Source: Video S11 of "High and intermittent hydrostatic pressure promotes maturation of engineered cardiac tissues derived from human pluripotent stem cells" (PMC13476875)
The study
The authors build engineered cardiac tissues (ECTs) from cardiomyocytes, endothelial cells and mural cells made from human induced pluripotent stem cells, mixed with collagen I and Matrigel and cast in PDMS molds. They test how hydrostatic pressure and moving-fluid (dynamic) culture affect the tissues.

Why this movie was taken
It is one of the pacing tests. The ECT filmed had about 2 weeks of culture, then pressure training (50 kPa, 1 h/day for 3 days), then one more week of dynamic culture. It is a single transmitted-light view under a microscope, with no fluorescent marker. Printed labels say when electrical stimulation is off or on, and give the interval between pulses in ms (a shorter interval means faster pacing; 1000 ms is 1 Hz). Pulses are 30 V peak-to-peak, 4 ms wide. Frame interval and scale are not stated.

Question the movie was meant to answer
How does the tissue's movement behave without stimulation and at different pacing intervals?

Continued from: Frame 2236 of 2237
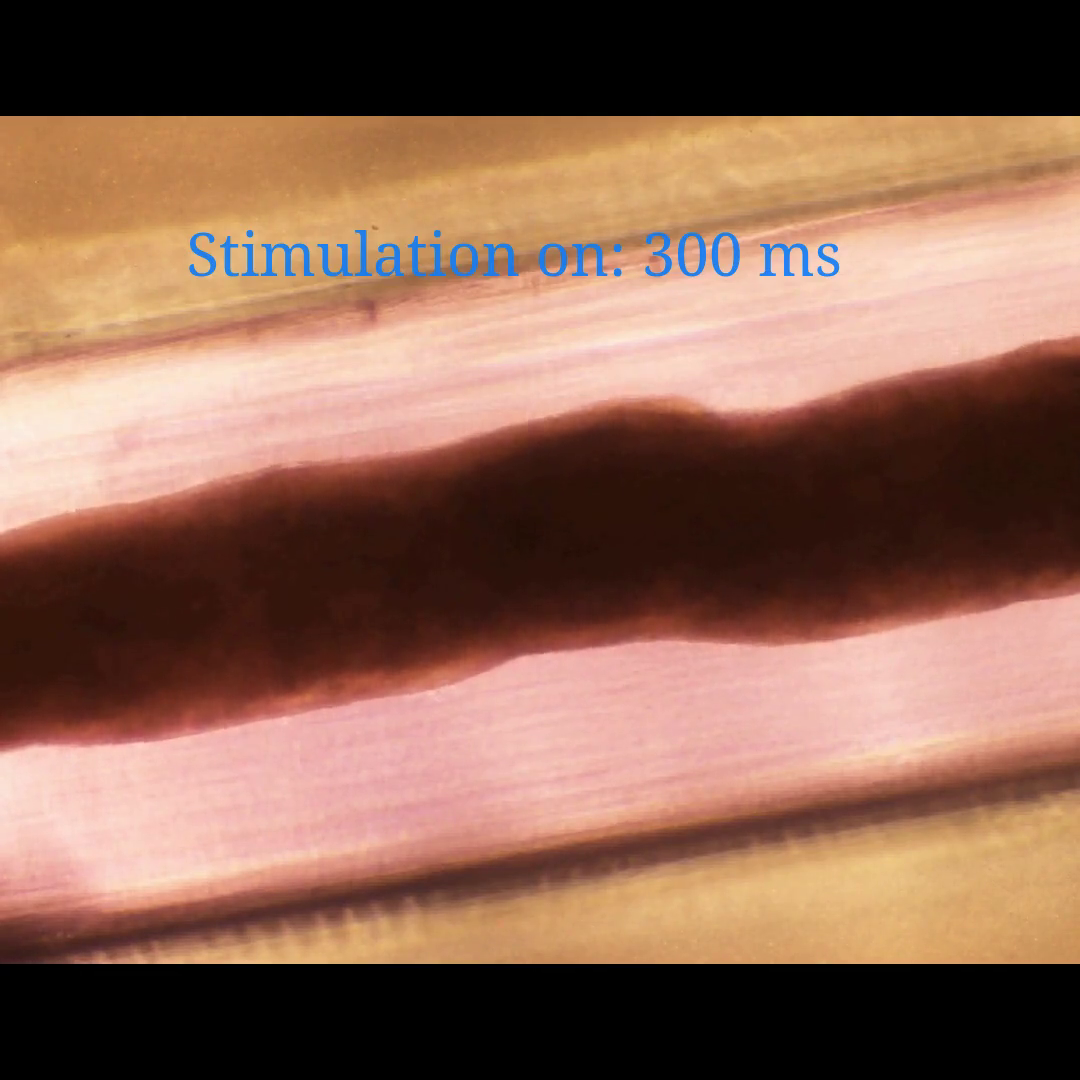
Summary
The engineered cardiac tissue is a compacted cord whose iPSC-derived cardiomyocytes beat as a linked mass. In related tissues, depolarisation releases calcium, myofilaments shorten, and calcium removal allows relaxation. Here, only movement of the cord margins reports this. Labels show pacing at 700 ms (about frames 193–525), 600 ms (673–953), 500 ms (1097–1349), 400 ms (1493–1717) and 300 ms (1925 to the end), though beating often starts and stops up to about 28 frames before the label changes. From 700 to 400 ms the cord beats steadily every 21, 18, 15 and 12 frames, exactly in proportion to the pulse interval. Other recordings from the study keep the same proportion, so the movie very probably runs in real time at 30 frames per second. Between trains the cord rests and makes isolated spontaneous beats. At 300 ms it moves much farther but irregularly, and its rhythm breaks near frame 2217. It returned to nearly the same rest after every train up to 400 ms, and again at frame 2229, so no lasting contracture was visible.

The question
The movie largely answers. Without stimulation the tissue beats slowly and unevenly (for example frames 33, 103, 158; 578, 629; 1803, 1899), with gaps of 32–96 frames (1.1–3.2 s) and full rest between. From 700 to 400 ms it answers every pulse. Peak displacement rises with rate, from about 2.5% of the cord's width at 700 ms to 2.7, 2.9 and 3.3%. Relaxation is complete at 700 ms, almost complete at 600 and 500 ms, and clearly incomplete at 400 ms, so the stroke is roughly constant. At 300 ms swings reach up to about 7%; a nine-frame rhythm (one beat per pulse) is clear in the opposite half but irregular beyond the notch, so full capture is not shown. Only every fourth frame was measured, so 300 ms needs a full-rate trace.

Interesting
1. Stroke holds up with rate. By the same image-based measure, it falls only about 9% from 700 to 400 ms here, but about half in the sister Video S10, whose tissue had no pressure training. That would fit better calcium handling after training, but this is one tissue each, filmed differently (measurement: fairly sure; cause: low confidence). Force and calcium recordings in matched groups would test it, including whether the large 300 ms swings are force or mechanical overswing.

2. The pause before the first spontaneous beat lengthens with driving rate: about 55, 72, 79 and 110 frames (1.8, 2.4, 2.6, 3.7 s) after 700, 600, 500 and 400 ms. This suggests overdrive suppression, but each rate was tested once, in order, and the spontaneous rhythm is uneven (moderate confidence). Randomised, repeated trains of equal pulse number, with and without Na⁺/K⁺ pump or HCN block, would test it.

3. Most unpaced beats start at the shoulder and the adjoining opposite half, about four frames ahead of the far end beyond the notch, while paced beats from 700 to 500 ms move nearly the whole cord at once. A pacemaking focus near the shoulder would explain this, and the shoulder also leads the final beat (order: fairly sure; focus: moderate). Voltage or calcium mapping would locate it.

